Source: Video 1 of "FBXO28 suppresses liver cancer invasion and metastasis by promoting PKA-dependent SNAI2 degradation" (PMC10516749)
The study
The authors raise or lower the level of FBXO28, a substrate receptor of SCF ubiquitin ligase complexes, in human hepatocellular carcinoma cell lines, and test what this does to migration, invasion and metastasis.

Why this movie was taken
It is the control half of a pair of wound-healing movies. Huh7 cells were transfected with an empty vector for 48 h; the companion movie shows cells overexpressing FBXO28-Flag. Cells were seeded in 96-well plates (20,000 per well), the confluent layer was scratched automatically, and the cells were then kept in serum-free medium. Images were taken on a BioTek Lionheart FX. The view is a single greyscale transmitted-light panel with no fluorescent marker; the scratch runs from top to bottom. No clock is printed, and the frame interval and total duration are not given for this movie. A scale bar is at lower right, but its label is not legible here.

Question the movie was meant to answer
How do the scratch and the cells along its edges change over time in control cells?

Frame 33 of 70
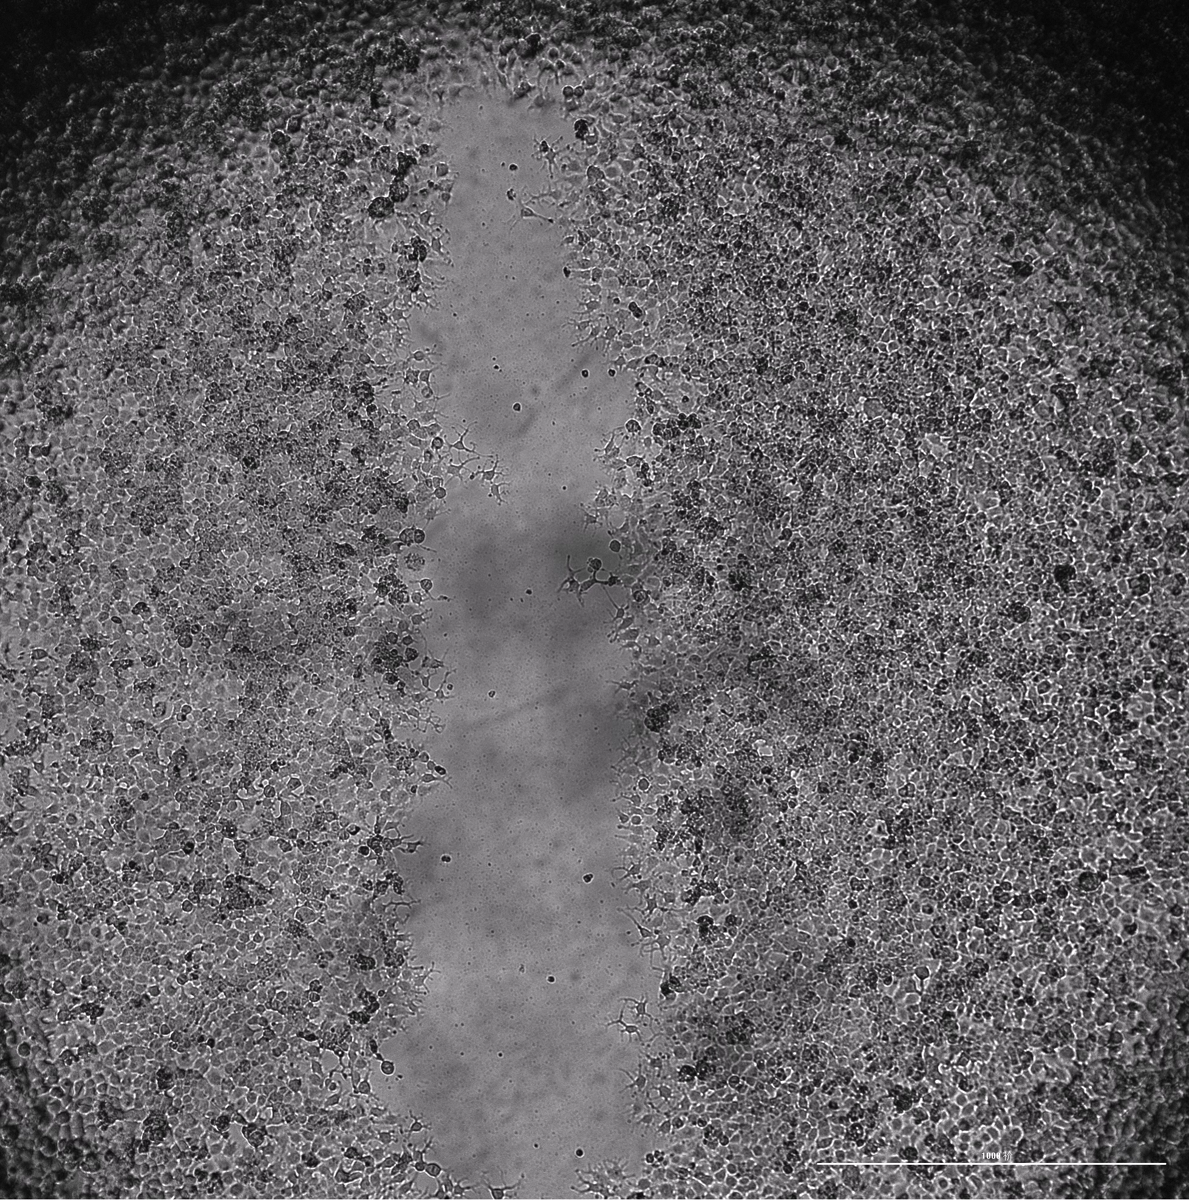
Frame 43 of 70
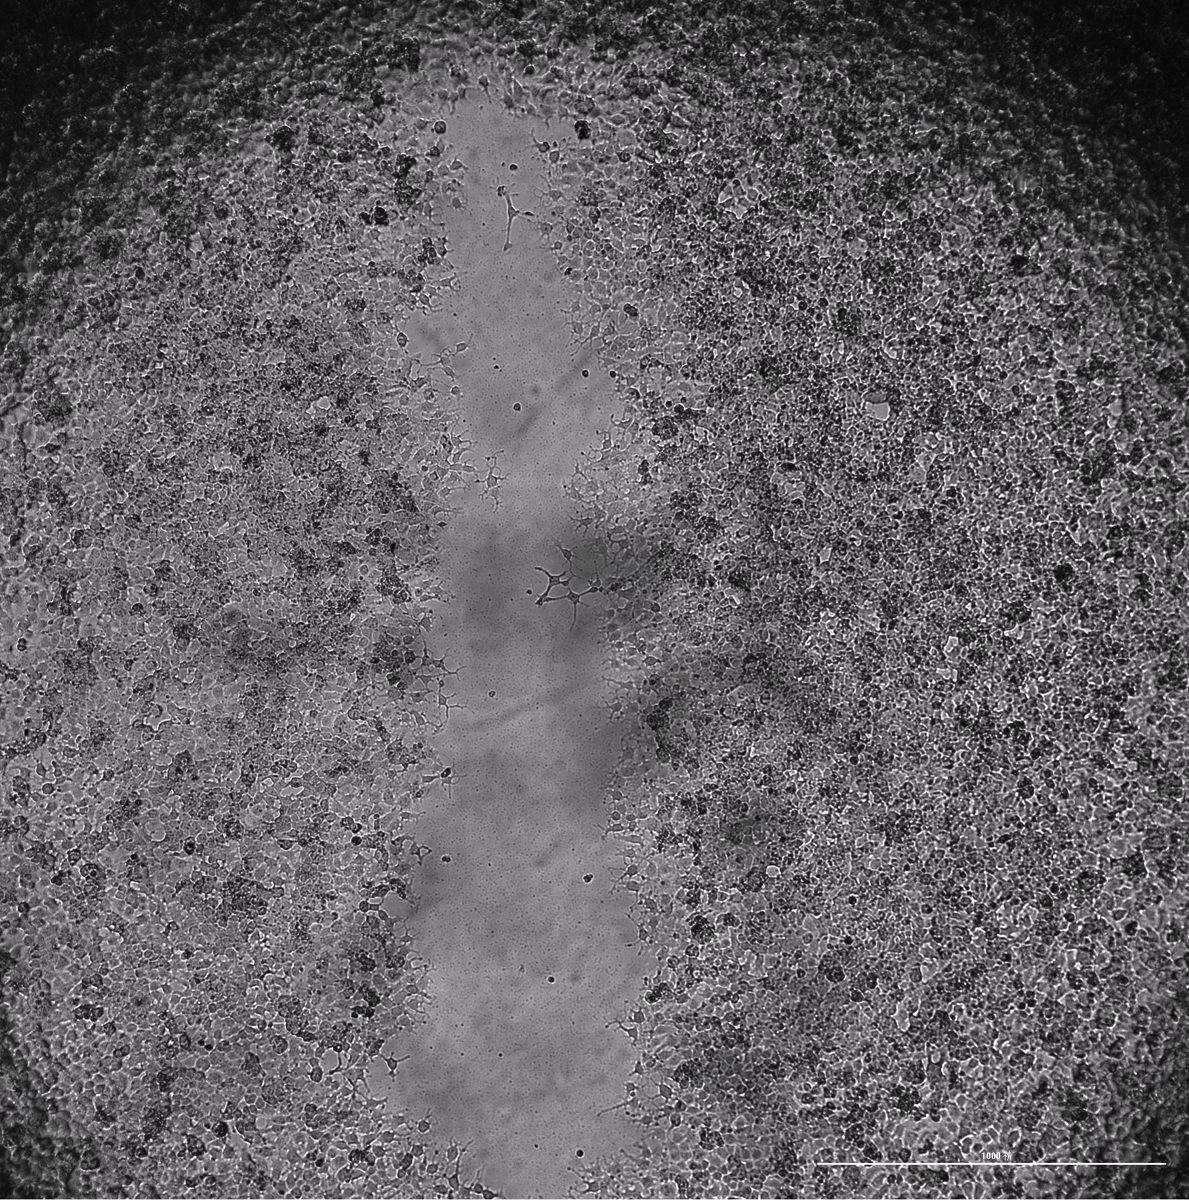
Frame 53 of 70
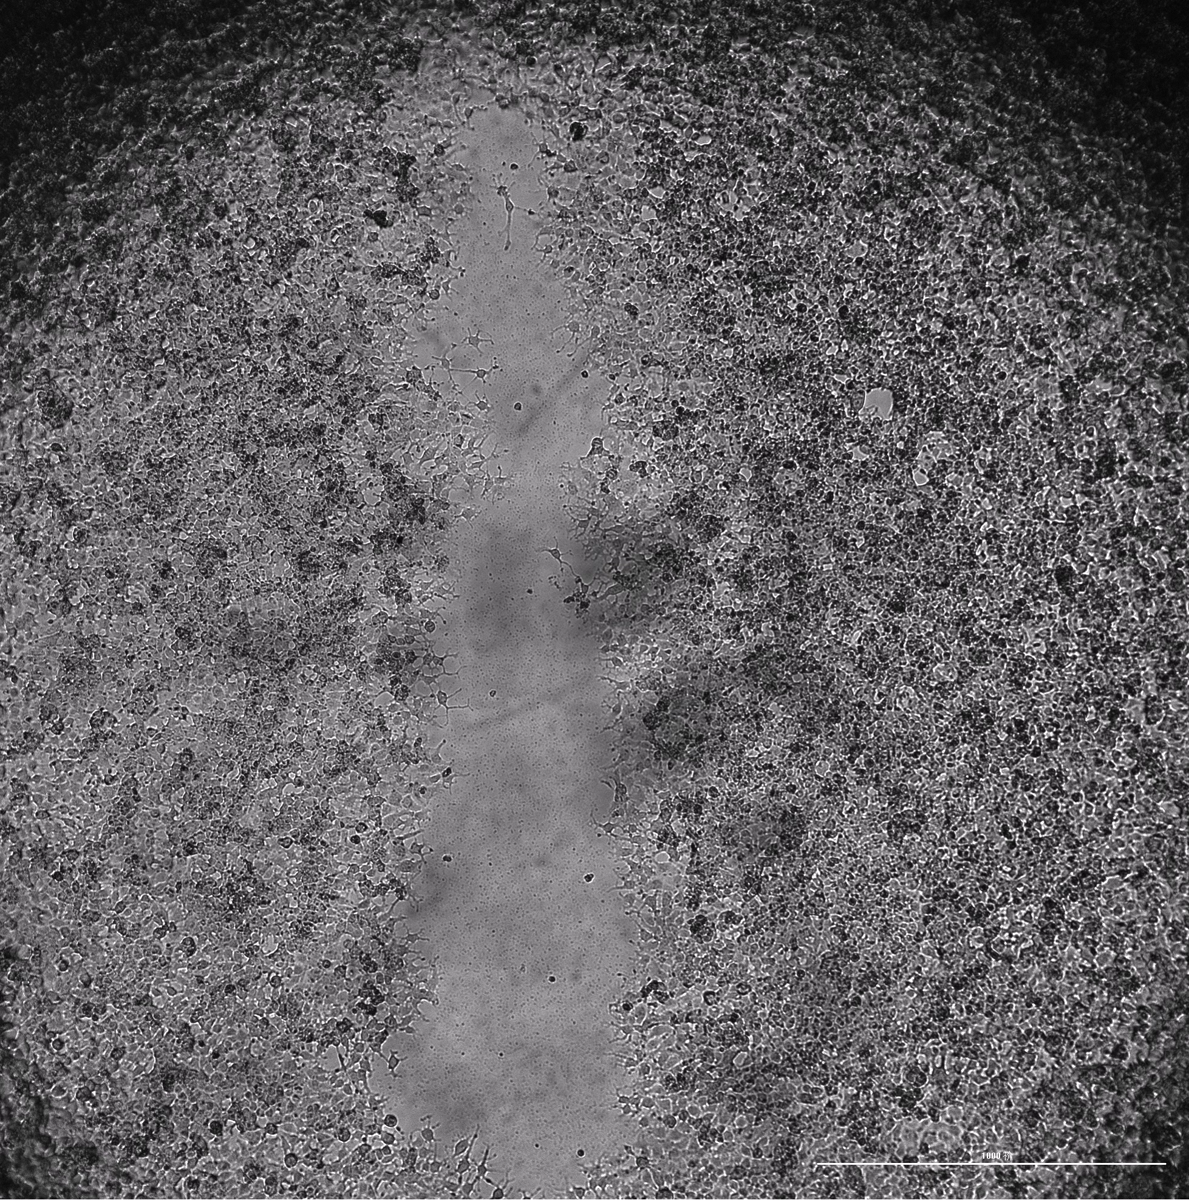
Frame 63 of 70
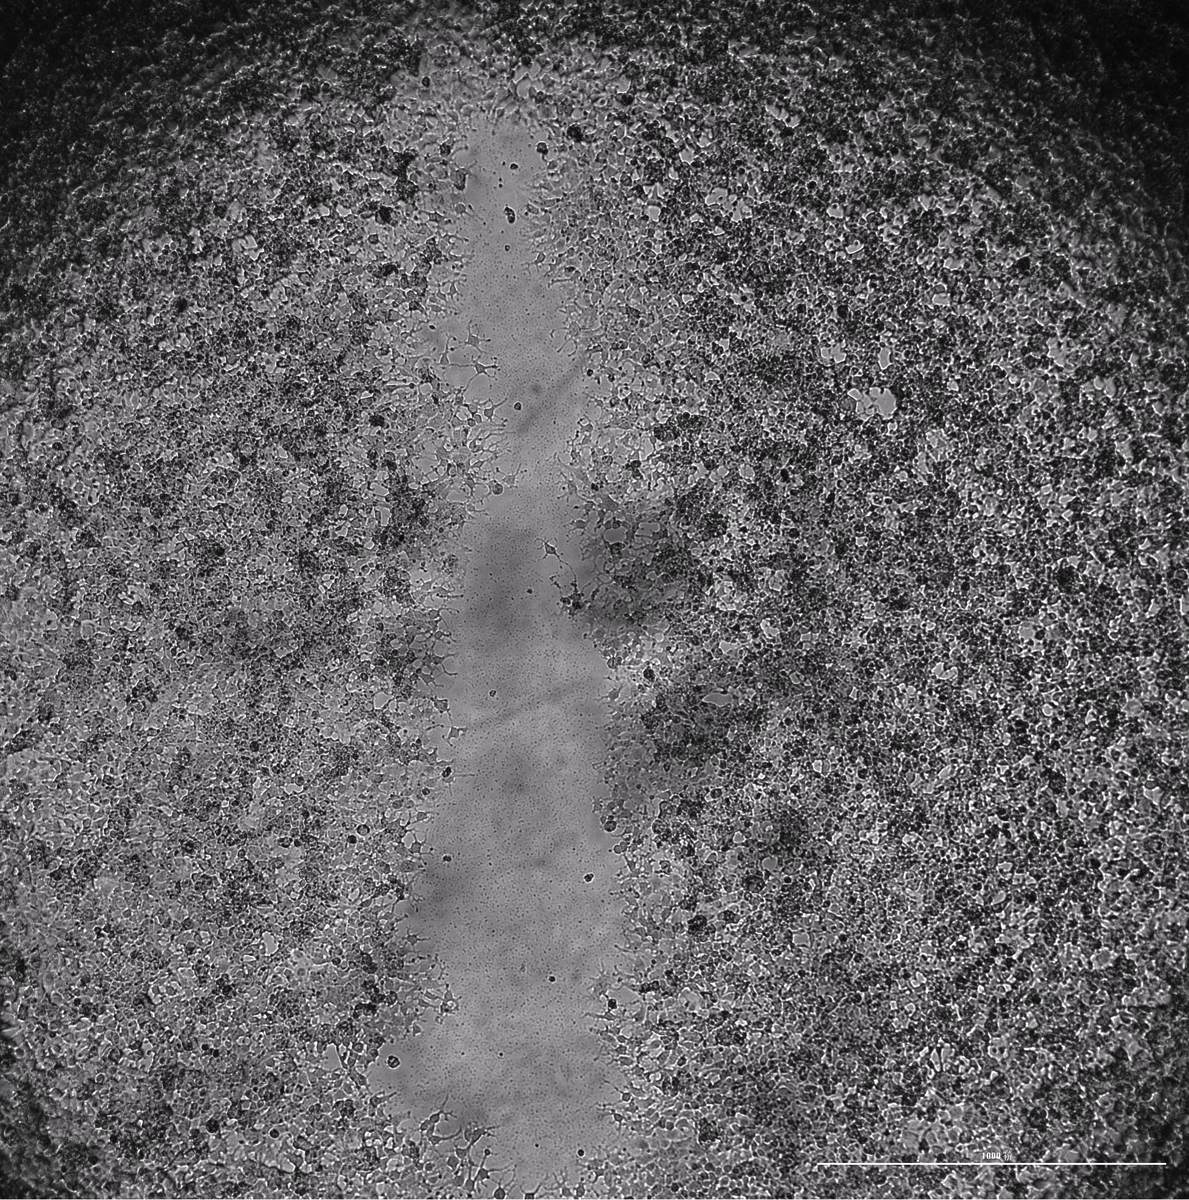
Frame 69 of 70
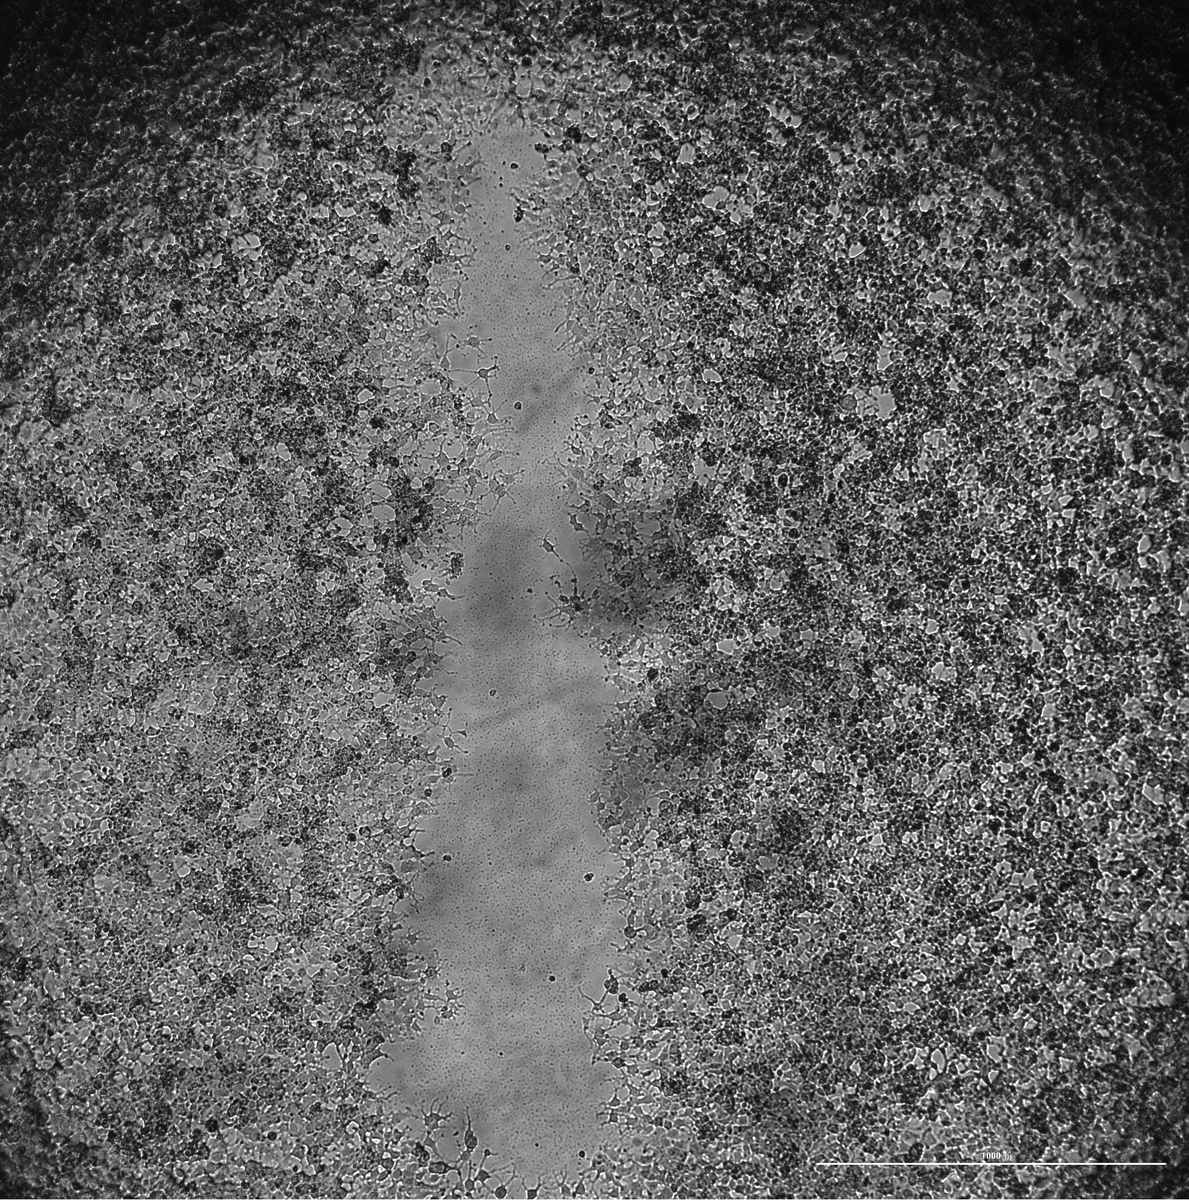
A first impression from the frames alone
Holes open, widen and partly refill deep inside the unscratched sheet. Seen: small smooth pale patches appear in the packed right-hand sheet around frame 43. One enlarges and is clearest around frames 51-59. It becomes lobed and is subdivided by bordering cells by 69, while new patches open elsewhere. The scratch does not predict tissue failure this far back, where cells show no movement toward the wound. Inference: the sheet may undergo repeated local rupture and repair, driven by contractile tension, cell death or weakened adhesion in serum-free medium. If cells behind the edge are busy closing holes, this could compete with inward migration. According to my earlier notes the companion well also develops late holes, so this need not depend on FBXO28 level.

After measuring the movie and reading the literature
Late holes open inside a starved liver-cancer sheet
From about 35 hours after a scratch, small patches of apparently bare plastic open in the packed cell layer far from the scratch, one clear large hole in the control well and many in the companion well, and most shrink or break up later; the cause was not tested.

No test available here identifies the cause: there is no myosin inhibitor, death dye, membrane label, serum comparison or unscratched well. The one spatial test of a trigger that could be run was negative.

What is seen is solid but small. Each image is shown twice; the companion's clock gives one image per two hours, so the control movie probably spans 68 h. In the control right-hand sheet a pale fleck appears beside a large rounded cell at frame 35, earlier than reported. It is a clear hole by 43, peaks at 320 px (about 58 µm across) at 55 and falls to about 150 px as thin processes cross it. Its grey level matches the scratch (about 136 to 138), not the sheet (about 100). Scratch debris barely moves, so drift and focus are unlikely. This is one large hole plus a few small ones, under 0.2% of the right-hand area. Pasted test patches show that large holes would not have been missed, though the smallest could be. The control left sheet does not show late opening: seeding gaps close by frame 29 and only small fluctuations follow.

The companion right sheet repeats the behaviour more strongly, from 0.13% of area at frame 31 to about 1.7% late. Following holes from birth, 9 of 22 birth events widened and 19 of 22 ended at half their peak or less, with some lineages counted twice. Total area does not fall, so holes turn over. One well per condition says nothing reliable about FBXO28.

My preferred reading, held at about 40%, is that crowded, starved cells round up, the sheet parts between them, and rim cells spread back. Both right sheets grow clumpier, and open companion holes tend to lie near clumps (p=0.02-0.055 in 7 of 8 non-independent frames). Against it, hole sites were not near clumps before opening (p=0.23-0.81), the control shows no proximity (n=6), and ring darkness is ordinary. Clumping may therefore follow opening. Cell loss remains a serious rival. A giant cell borders the largest hole in each well, but clearly only 1 of 12 in the companion.

Competition with wound closure is not supported: the edge moves fastest early, and deep cells barely drift.

The paper does not mention the holes; Fig. 1A plots wound width only. Bulk self-rupture under raised contractility is known in MDCK (PMC11525174), spontaneous holes in smooth muscle (PMC10008632), and healing holes in a model (PMC13469578). Only the setting is new. Its practical value is a caution to inspect the sheet behind the edge in long starved assays.

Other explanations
1. Loss of dying or detached cells (about 25%). For: starvation, dark debris. Against: no dying cell seen at the named hole (1 of 1) or the largest companion hole (1 of 1), each with a surviving large neighbour; authors report unchanged number and viability in serum-free medium (figure S1 not available). 2-h sampling and no dye leave it open; not scored for other holes.
2. Rounding or crawling of one giant cell (about 15% for the named hole, <5% generally). For: the largest hole in each well (2 of 2) borders an unusually large cell. Against: clear in only 1 of the 12 largest companion holes.
3. Blister or very flat living cell over the pale area (about 10%). Against: scratch-level grey, featureless interior. Transmitted light cannot exclude it.
4. Old seeding gaps reopening (about 8%): both left sheets began with gaps, and 2 of 13 companion right-sheet sites had a >=60-px patch before frame 30; no patch was detected at the named hole site in frames 25-33.
5. Focus, illumination, drift, compression (<3%): stable debris and persistent rims.

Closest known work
Nearest: PMC11525174 (opened, passages): MDCK monolayers tear along cell-cell junctions within the bulk, not the edges, when myosin contractility is raised with calyculin; blebbistatin prevents it. Same: bulk rupture without external stretch. Differs: suspended without substrate, drug-driven, no healing seen in the passages read.
PMC10008632 (opened, passages): dense smooth-muscle sheets spontaneously open holes by contraction, then retract into clusters. Differs: mesenchymal cells, holes lead to clusters rather than refilling.
PMC13469578 (opened, passages): simulated spontaneous holes that can heal, citing MDCK holes on soft substrates. Differs: needs collective flow and low friction; here deep drift is near zero.
What is left as new: only the setting, a serum-free Huh7 scratch assay in a plate well, with short-lived holes behind the edge. No such report found, but searches see titles and abstracts only.

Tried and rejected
Clumps as predictors of where holes open: not supported. Ring darkness around companion holes: no difference. Clump proximity in the control: none, n=6. Giant-cell neighbour as a general rule: 1 of 12. Late hole increase in the control left sheet: not found. An earlier count (11 of 13 sites, adjacent lobes included, ending at half peak or less) was biased because sites were chosen at mid-movie; replaced by tracking from birth. Widening as the rule: only 9 of 22. Power-spectrum cell size: no usable trend. First motion tracking failed in software, rerun in a check. First detector was looser.

